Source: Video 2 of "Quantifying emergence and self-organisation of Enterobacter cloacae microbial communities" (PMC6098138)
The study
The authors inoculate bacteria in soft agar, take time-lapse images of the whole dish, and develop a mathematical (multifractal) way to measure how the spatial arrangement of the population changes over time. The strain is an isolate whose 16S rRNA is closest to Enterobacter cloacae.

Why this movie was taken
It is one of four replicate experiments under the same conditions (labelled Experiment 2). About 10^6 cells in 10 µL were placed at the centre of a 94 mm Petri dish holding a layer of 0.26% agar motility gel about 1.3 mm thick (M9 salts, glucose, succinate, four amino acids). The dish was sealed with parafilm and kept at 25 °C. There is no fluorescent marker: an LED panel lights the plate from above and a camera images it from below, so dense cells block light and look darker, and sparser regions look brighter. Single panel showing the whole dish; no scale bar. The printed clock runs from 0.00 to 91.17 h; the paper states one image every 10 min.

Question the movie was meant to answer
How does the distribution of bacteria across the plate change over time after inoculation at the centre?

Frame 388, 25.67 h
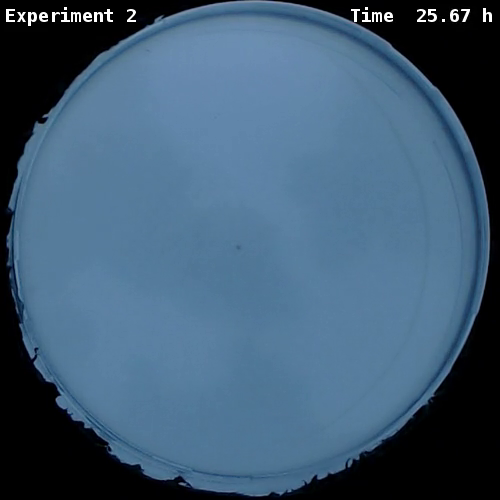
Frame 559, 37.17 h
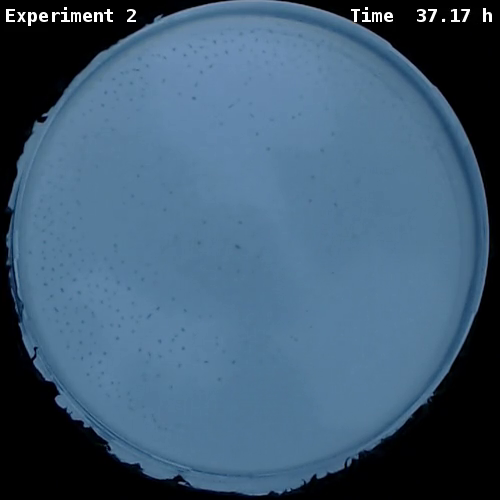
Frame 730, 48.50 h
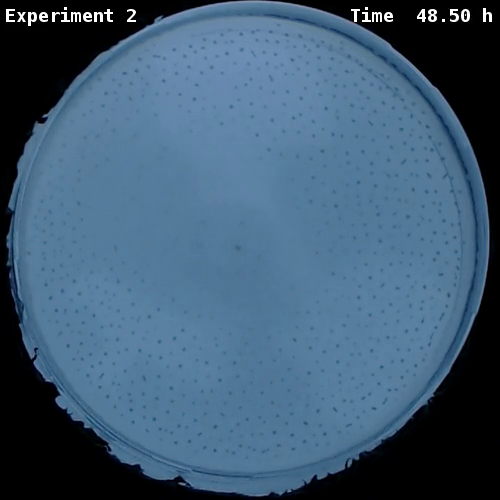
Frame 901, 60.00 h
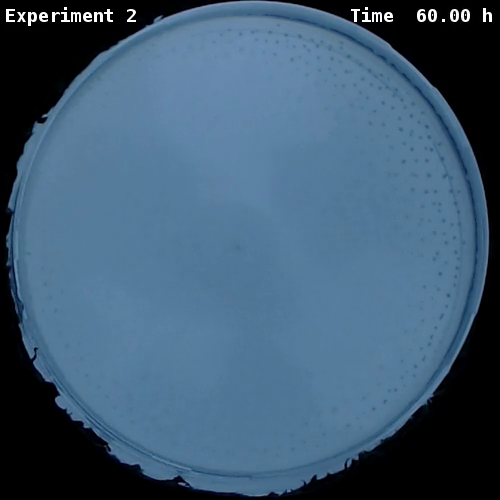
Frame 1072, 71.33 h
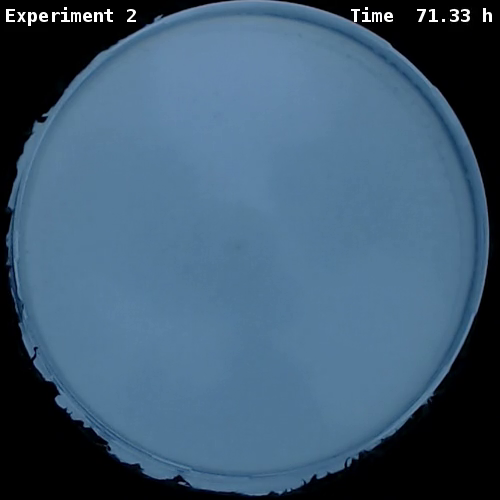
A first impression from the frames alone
Rim sharpness seems to follow the cells' state: blurred when they are dispersed, crisp while they are clustered, blurred again to the end. Seen in the close-ups: the thin edge line and dark rim are crisp through 21 h, soften between about 23 and 28.5 h, become crisp and scalloped again from about 39-41 h as clusters form, then soften from about 65 h as the clusters vanish and stay soft to 91 h. Established: light scattered by suspended cells lowers the contrast of structures viewed through them. Inference: the rim may act as an unintended turbidity gauge, showing cells gathered out of the gel and later returned to it and remaining as scatterers. Part of the scalloping could instead be bacteria accumulating on the gel edge. Caution: softening begins before the visible band reaches this wall, so lid condensation, refocusing or exposure changes remain serious alternatives.

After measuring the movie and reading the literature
Dish rim blurs, sharpens, reblurs as bacteria cluster
In four dishes filmed together, the dish rim seen through the gel went blurry as bacteria spread, became partly crisp again in most places while they were clumped, and blurred once more after the clumps broke up, while edges outside the gel did not follow this cycle.

In these dishes bacteria spread from the centre, gather into hundreds of clumps and then disperse. The first reader noticed that the rim seemed to lose and regain sharpness in step. It does, with limits. The cause is untested: there is no sterile dish and no cell count, and my attempt at a second gauge, condensation edges on the lid, was inconclusive.

After correcting a camera drift shared by all plates, I measured edge steepness in 15-degree sectors. In Experiment 2 the inner rim falls from 1.0 to 0.27 by 28-34 h, recovers to 0.59 at 47-50 h and drops to 0.22 by 90 h. Across four plates, 58 of 61 rim sectors softened and 45 of those 58 partly recovered. A thin line inside the rim shows the whole cycle in 33 of 36 sectors. Outer dish and film edges typically stay within about 7-9% and do not follow the clumps, although a few in Experiments 1 and 3 drift above 1.2. Focus or exposure changes are therefore poor explanations.

Timing is local. Softening follows the direction of the band in every plate (Spearman 0.78-0.98), and the second blur follows clump fading in three of four plates; in Experiment 3 the link is not significant. Clump onset predicts recovery significantly in only two plates, and in Experiments 1 and 3 recovery comes before the dots. Comparing plates at the same angle gives 0.65, 0.76 and 0.35 for band, fading and onset, with some pairs of the wrong sign. The typical correlation of 0.9 with clump contrast is weaker evidence than it looks, since both curves have one hump. In Experiment 4 the same straight line with the same end point reappears, so the original structure is seen again.

The best reading is that dispersed cells scatter light and clumping partly clears the medium. Fog is a poor explanation for the recovery and second blur because its patches persist, but it may well contribute to the first softening, which precedes the visible band by about 4-6 h. An invisible advance population is possible, but brightness maps showed no clear precursor. Clumps against the wall probably cause part of the scalloped rim in Experiment 2.

The source paper reports clumps forming and disintegrating; I found no mention of the rim, which its Figure 1 covers with a circle. Dissolving aggregates are known in this species. What is new is a measured case of familiar optics in these four co-filmed dishes, possibly useful as a free turbidity gauge.

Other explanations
Refocus, exposure, compression or camera motion (under 3%): outer edges in the same frames do not show the cycle and onset differs by up to 6 h round the main dish. Drift was real and corrected.
Condensation or fog on lid or wall (about 10% as sole cause; about 35-40% as a contributor to the first softening): for, patches appear from about 6-15 h and softening precedes the band. Against, patches persist to 91 h through the recovery and second blur; softening follows each plate's own band timing (pooled Spearman 0.88, n=58; 0.65 after removing angle means).
Cells coating wall and meniscus and later leaving (about 10-15%, may coexist): for, scalloped rim; early softening at the wall. Against, the thin line 15-25 px inward has a median t50 0.2-3.8 h before the rim.
Clusters at the wall falsely raising the gradient (about 5-10% as main cause): they do sit against the main-movie rim at 44-65 h, so part of the gain there may be this. Against, the smooth rim and straight line of Experiment 4 also return, and in Experiments 1 and 3 sharpening precedes the dots.

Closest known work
Nearest opened: PMC6098138 (source): same movies and the same gather-and-disperse sequence; no optical reading of the rim found.
PMC8759663 (opened at keyword passages): E. cloacae aggregates form, move, merge and dissolve after 36 h; same biology, no contrast readout in the passages read.
PMC6448878 (opened at keyword passages): E. cloacae complex bands in 0.26% agar, four plates per apparatus, imaged from below 'to avoid image aberrations from the lid'; no blur readout found.
PMC9343779 (not opened): growth curves from scanned images of broth in microplates by a classifier; different sample and method.
PMC8987074 (not opened): only its reference list mentions the shower-curtain effect.
Left as new: the per-sector measurement that the rim and line blur, partly recover and blur again with clustering. The underlying optics is established knowledge.

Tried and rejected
Template run without registration gave false dips shared by all plates, traced to drift. Two runs returned nothing and were rewritten. Condensation edges as a second gauge: widths mostly 5-7 px, no consistent cycle; inconclusive, and I had no visible positive case for that measure. Whole-dish gradient percentiles peaked at 47-52 h in all four plates but may include leftover dots, so not used. Kymographs of 8 sectors showed no clear precursor. Searches found no matching optical readout.

